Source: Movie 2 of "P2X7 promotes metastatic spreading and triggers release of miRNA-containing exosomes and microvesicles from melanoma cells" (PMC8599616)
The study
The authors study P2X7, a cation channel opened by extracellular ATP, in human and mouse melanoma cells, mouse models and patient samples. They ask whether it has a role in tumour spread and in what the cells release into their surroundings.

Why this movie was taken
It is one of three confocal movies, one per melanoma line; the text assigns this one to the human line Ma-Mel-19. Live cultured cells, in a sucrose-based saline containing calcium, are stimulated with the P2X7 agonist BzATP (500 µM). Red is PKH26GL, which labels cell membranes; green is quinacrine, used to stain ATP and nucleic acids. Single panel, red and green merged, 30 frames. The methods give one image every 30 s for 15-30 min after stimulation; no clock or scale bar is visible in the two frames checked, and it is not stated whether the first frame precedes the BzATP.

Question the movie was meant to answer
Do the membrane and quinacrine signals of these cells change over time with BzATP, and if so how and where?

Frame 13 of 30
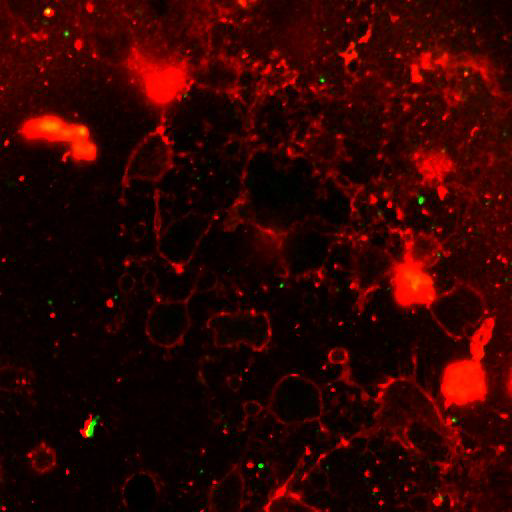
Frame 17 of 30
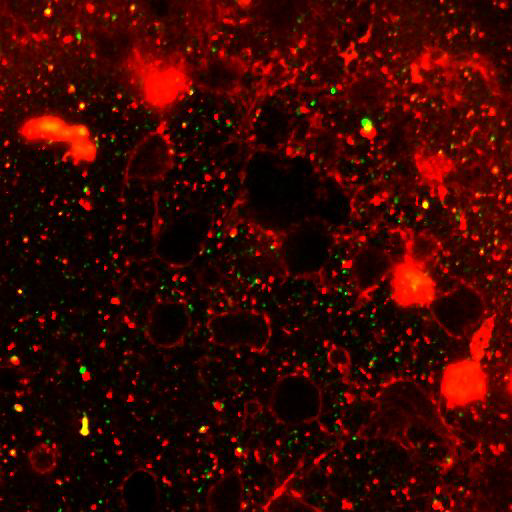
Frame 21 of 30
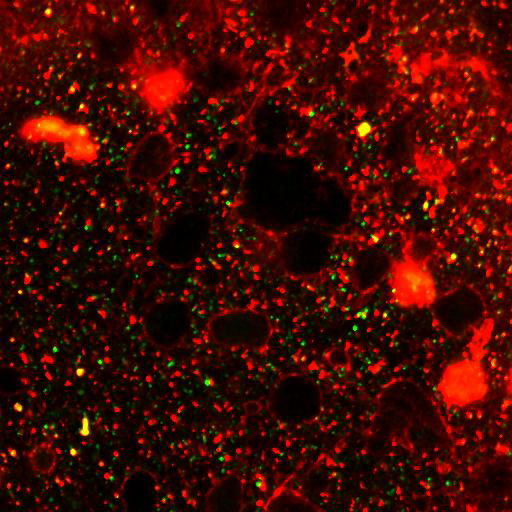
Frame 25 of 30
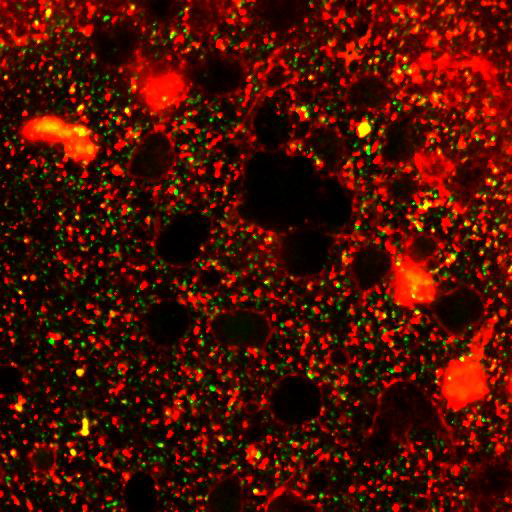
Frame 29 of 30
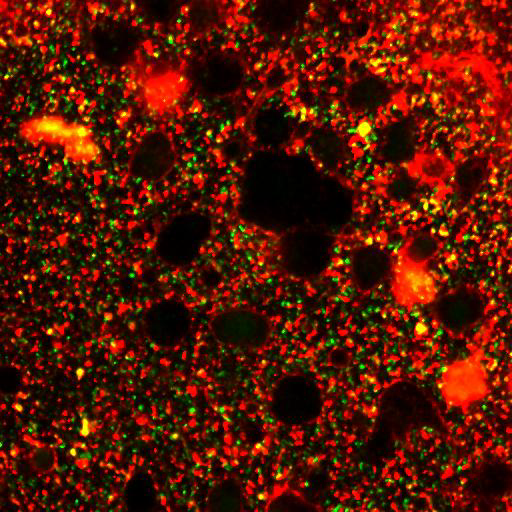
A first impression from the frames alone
Two mixed particles show offset PKH26 and quinacrine while moving, then coincide once stationary, so many apparently single-dye particles may carry both. Seen: the particle in the cell-free area has separated PKH26 and quinacrine signals at frames 12-13 and overlaps from frame 14, when it stops moving. A second bright particle in the upper cluster repeats this, offset at frames 15-17 and overlapping from about frame 18, then stays put. Several other persistent particles also carry both dyes. Established: if the two channels are scanned one after the other, a moving object appears displaced between them. Inference: the roughly 30-40% coincidence measured earlier may be a lower limit set by motion, not a true split into membrane-only and quinacrine-only populations. That would change the reading of what is released. PKH26 spots look more numerous or larger, so some PKH26-only material probably remains.

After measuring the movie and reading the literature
Moving double-stained particles can look falsely single-coloured
After the P2X7 agonist, at least three floating particles look split into a red and a green copy while moving and carry both dyes once still, probably because the two colours were recorded at different times, although some still particles really do show only the red dye.

What cannot be shown comes first. The paper does not state how the two colours were scanned, no simultaneous recording exists to compare, and settled particles may not represent those still moving. Red and green mobile spots did not clearly pair above adjacent-frame controls.

The observation itself holds. Three of three followed particles, picked because the split was visible, appear in red alone, then as displaced red and green copies 4-10 px apart, then as one still, double-stained object. In Sk-Mel-28 one large aggregate appears in red alone and in both dyes one frame later.

The population agrees. Of stationary red spots 601/835 carry green, against 697/5979 mobile ones; for green the counts are 628/767 and 770/4488. Coincidence falls steadily with step size, from 62% to 3% for red, and the contrast survives brightness matching. Both other movies show it. Bleed-through and fixed misalignment do not explain it.

The best explanation is that the colours were recorded at different times, so a moving particle is drawn twice, or once. Arrivals in Sk-Mel-28 support this: 24 of 92 are caught in red alone and 2 in green alone. The order is weak in Ma-Mel-19 (11 to 4) and reversed in B16-F10 (0 to 6, half in one frame). The cause is therefore inferred: very likely for the followed particles, and likely but untested as a major cause of low coincidence among mobile spots.

The wider claim, that many single-colour particles carry both dyes, is only partly supported. Of the stationary red spots, 234/835 show no green. I first thought dimness explained this, but 209 of them should have shown green at the typical ratio, and 86 even at a low ratio. A real membrane-rich, quinacrine-poor minority is therefore likely, as the first reader suspected. The 30-40% coincidence was not reproduced; over all spots it was 13-28%.

For the biology, low overlap in these movies should not be read as a clean split between membrane-only and quinacrine-only release. The paper already says its vesicles are quinacrine-positive, and its Fig. 5B shows the split particle without comment. Nothing here shows that the particles are vesicles: no vehicle movie exists, and PKH26 can form look-alike particles. Motion-induced loss of colocalisation is known (PMC3984138), so this is a known imaging effect in a new place. Simultaneous recording, or immobilised collected particles, would settle it.

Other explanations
1. A real mixture: dual particles that settle preferentially plus single-dye ones that stay suspended. FOR: no clear mobile pairing; 234/835 stationary red without green, 209 of which should have been detectable at the typical ratio; similarly 380 of 429 in Sk-Mel-28 and 125 of 125 in B16, though some of these may be membrane remnants. AGAINST as sole cause: 3 of 3 followed particles look split while moving, before settling. About 30% as the main cause; a true low-quinacrine or PKH26-only minority is likely in any case.
2. Quinacrine taken up after settling. FOR: red-first arrivals; other-dye fraction in Sk-Mel-28 rises 0.54 to 0.69 in one frame. AGAINST: in Ma-Mel-19 mean green steps 8, 28, 65, 69, 68 and the fraction is flat (0.60, 0.66, 0.65); displaced green copies precede settling; B16 has the opposite order. About 5%.
3. Two separate particles that stick together. AGAINST: red and green copies of comparable size merge into one in 3 of 3 (red 70 px, green 58 px for particle 3). About 5%.
4. Spectral bleed-through. AGAINST: a check. About 3%.
5. Fixed misregistration. AGAINST: near-zero offsets at rest. Under 1%.
Separate and unsettled: vesicles, debris or dye aggregates. PKH26 makes vesicle-like non-specific particles (PMC12087298).

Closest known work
Nearest: PMC3984138 (opened at passages). Same principle: non-simultaneous two-channel imaging of moving vesicles makes direct overlap miss associations; point-pattern matching offered. Differs: intracellular integrin/EGF vesicles. Left as new: only that this affects these particular PKH26/quinacrine movies, with counts.
PMC8741769 (opened at passages): PKH26 and mEmerald-CD81 co-label 4.6% of EVs set in agarose, so low PKH26 coincidence can arise without motion; differs in dyes and in isolated EVs.
PMC12087298 (opened at passages): PKH26 forms EV-like non-specific particles; bears on identity.
PMC10357400 (search abstract only): EV transit-time variation causes wrong multicolour colocalisation in flow.
PMC10531279 (opened at passages): P2X7 review; passages returned do not treat PKH26/quinacrine coincidence.

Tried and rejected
- Detection limit as the reason settled red spots lack green: rejected for most; 209 of 234 should have been seen at the median ratio, 86 at the 10th percentile. In Ma-Mel-19 they are dimmer (median contrast 52 vs 89), so it may explain a minority.
- Local pairing of mobile spots: excess within 8 px is 0.13 per red spot at lag 0, 0.125 at lag +1, 0.07 at lag -1; size-selected version weak.
- Offset growing with step size: median offset rises from 1 to about 3-4 px for red in Ma-Mel-19, but the 6 px search limit and chance neighbours can produce this; not used.
- Arrival order in Ma-Mel-19 (11 to 4) and B16 (0 to 6): too weak or clustered.
- Straight edge of the Sk-Mel-28 aggregate at frame 22 as proof of a scan cut: scan axis unknown, so suggestive only.
- Departures: only 3 in main. Aligned intensities of Sk-Mel-28 red-first arrivals returned nan.

